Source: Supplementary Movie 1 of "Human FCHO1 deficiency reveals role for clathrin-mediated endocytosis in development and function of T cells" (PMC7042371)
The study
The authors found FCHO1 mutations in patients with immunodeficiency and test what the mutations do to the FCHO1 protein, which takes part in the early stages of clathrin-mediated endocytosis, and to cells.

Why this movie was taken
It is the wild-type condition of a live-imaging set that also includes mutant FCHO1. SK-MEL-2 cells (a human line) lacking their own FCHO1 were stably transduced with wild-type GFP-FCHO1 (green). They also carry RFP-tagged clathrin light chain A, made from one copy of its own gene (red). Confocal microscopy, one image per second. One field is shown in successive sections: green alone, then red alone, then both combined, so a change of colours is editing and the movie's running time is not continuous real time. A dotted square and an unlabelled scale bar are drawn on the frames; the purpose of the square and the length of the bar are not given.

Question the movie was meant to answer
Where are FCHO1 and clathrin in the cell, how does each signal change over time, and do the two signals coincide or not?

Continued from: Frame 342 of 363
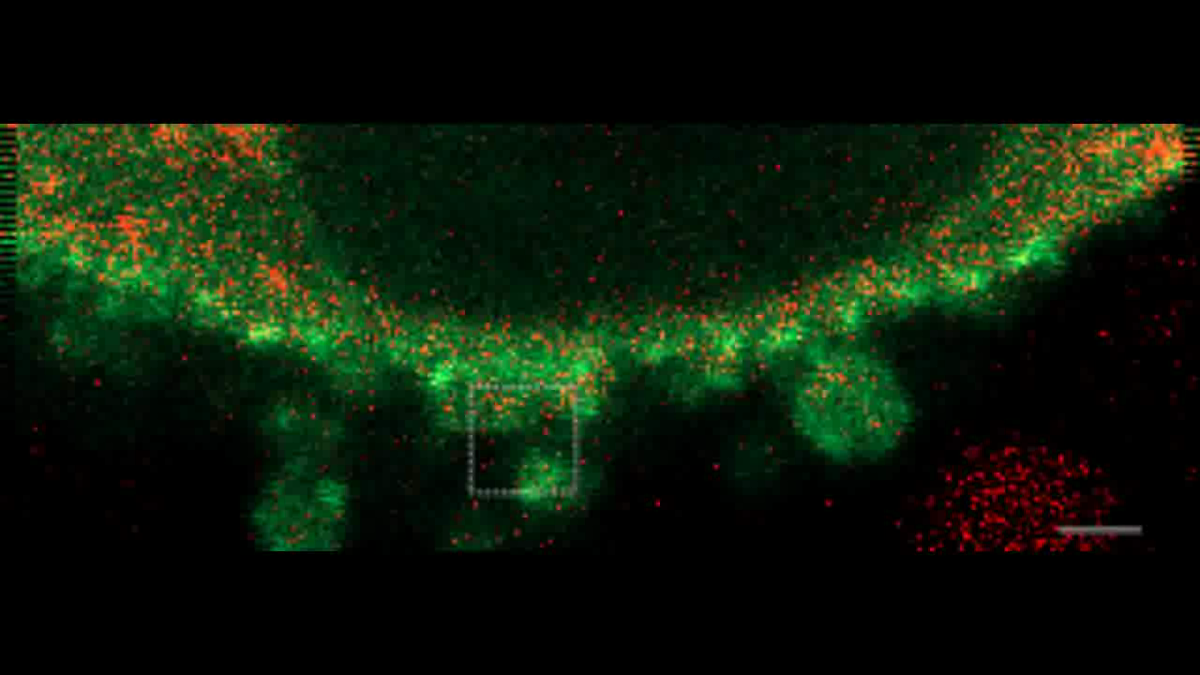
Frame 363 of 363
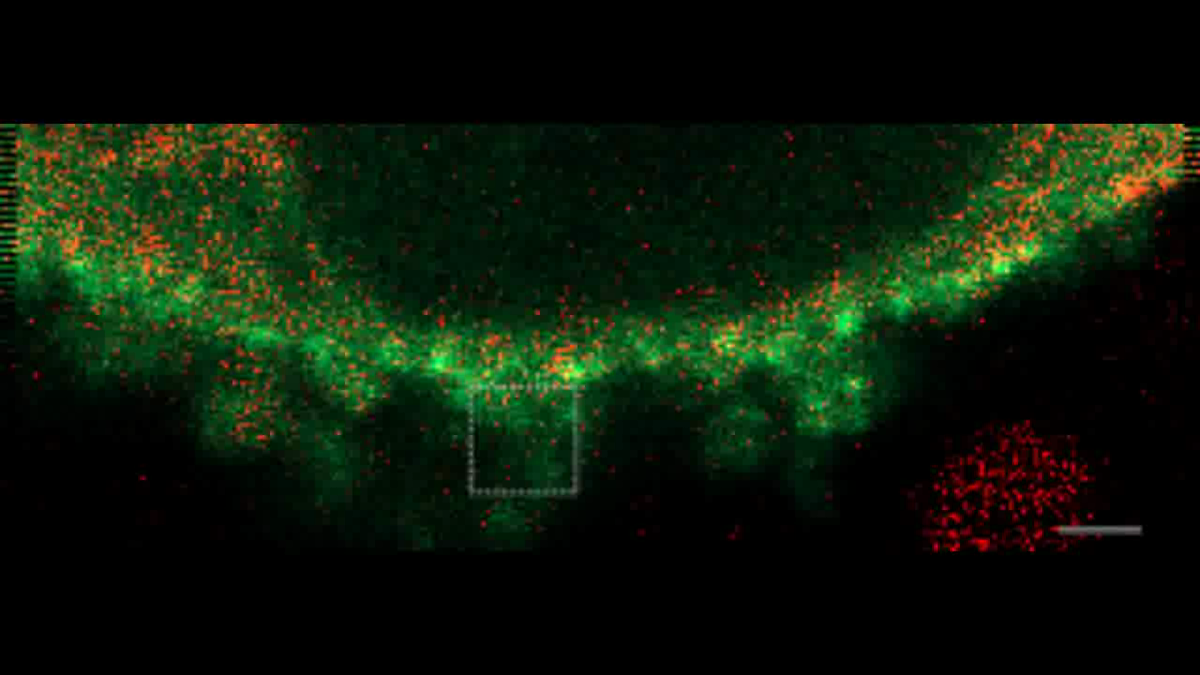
The cell reels in the round bleb and opens another beneath the thick cytoplasm. The round bleb loses its smooth outline within about 15 seconds as GFP-FCHO1 turns patchy and brightens at its base with little clathrin, repeating the retraction pattern. The remnant in the square fades to haze, leaving pinching off unresolved.

The new bleb appears faintly and gains both proteins over about ten seconds, perhaps while rising into focus. It carries unusually dense clathrin specks but no lasting shared spot, again suggesting inflowing cytoplasm.

An FCHO1 cluster on the margin beside this bleb persists throughout, overlapping clathrin for about two-thirds of the interval before clathrin thins. In other cells FCHO1 is lost from the bud before clathrin [PMC3062526], so this is not a clear coat cycle; bleaching or drift could contribute. The clearest shared site lies on the cell edge at the square's upper corner nearer the round bleb. FCHO1 is clustered there throughout, and clathrin climbs well above the neighbouring margin over roughly the last ten seconds. That is the order expected of a maturing coat, although cytoplasm returning from the subsiding bulge could also concentrate clathrin there. Clathrin also stays slightly raised at the far-margin cluster.

Overall, FCHO1 favours the plasma membrane and clathrin extends deeper; along the margin the two tend to be dense in the same places, but single coat lifetimes remain unresolved.

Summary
FCHO1 binds plasma membrane and, in other cells, helps AP-2 gather cargo and recruit clathrin. This movie shows the same roughly 120 seconds three times: GFP-FCHO1 (frames 1–121), clathrin (122–242), then both (243–363). Throughout, the cell cycles blebs along an edge that does not spread overall. A bleb enters the square at about 18 s and collapses by about 70 s. Two others swell near the far margin at about 20–34 s and retract by about 80 s. A large round bleb inflates by about 90 s and is being drawn in by 120 s.

Expanding blebs round up within seconds and carry mostly diffuse FCHO1, with variable, grainy clathrin, as expected of inflowing cytoplasm. Retracting blebs shrink over tens of seconds while FCHO1 becomes patchy on their edges and bases. Rebuilt actomyosin cortex probably drives this, though actin is unlabelled. Clathrin in the square's bleb enters and drains without forming a lasting compact spot.

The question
The movie answers partly. GFP-FCHO1 occupies the cytoplasm but is enriched at the outer margin, in clusters that come and go or persist for tens of seconds (frames 1, 111). Clathrin fills deeper cytoplasm, with marginal patches of which a few last about 35 s (frames 147–182). The signals coincide partly, but more than chance: along the cell edge, places dense in FCHO1 tend to be dense in clathrin (correlation about 0.4, falling to near zero when one signal is shifted along the edge). The match is weaker toward the far margin, where most blebs were followed. It is not explained simply by edge position or nearby FCHO1 density, and it is much weaker (about 0.1) in the companion A34P mutant movie, where FCHO1 is diffuse; that is one cell each. Diffuse mixing in the square's bleb (frame 262) probably reflects shared cytoplasm instead, and FCHO1 clusters on retracting blebs carry little clathrin (frames 278–309). At one edge site clathrin rises on an FCHO1 cluster already present (frames 352–363), but no full sequence of arrival and loss was seen. Clathrin bleaches fast, losing about 30% in the thick cytoplasm within five seconds. Bleb motion and focal drift also prevent single coats from being followed.

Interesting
First, FCHO1 condenses on retracting bleb edges with little clathrin (frames 278–309, 343–363). It may bind slack or folded membrane without building coats. I am fairly sure of the pattern, unsure of the cause. A general membrane marker, with AP-2 and actin labels, would separate folding from recruitment; a membrane-binding mutant would test dependence on FCHO1's F-BAR domain.

Second, some marginal FCHO1 clusters persist with intermittent clathrin, such as the spot flanking the square (frames 310–342). They could be early or stalled sites, or membrane reservoirs. In other cells the close relative FCHO2 gathers before clathrin and then forms a ring around the coat [PMC9054013], too small to resolve here. Confidence is low because faint coats may be missed. TIRF imaging of flat cell surface with brighter clathrin, AP-2 and labelled cargo would test this.

Third, the outlying lobe contains clathrin but no detectable FCHO1, and it enlarges, recedes and returns (frames 243–363). It is probably a blebbing neighbour expressing little GFP-FCHO1, with moderate confidence. If so, blebbing would not require the transgene. A wider field, a membrane dye and blebbing counts at several light doses could identify it and test whether imaging provokes blebs.

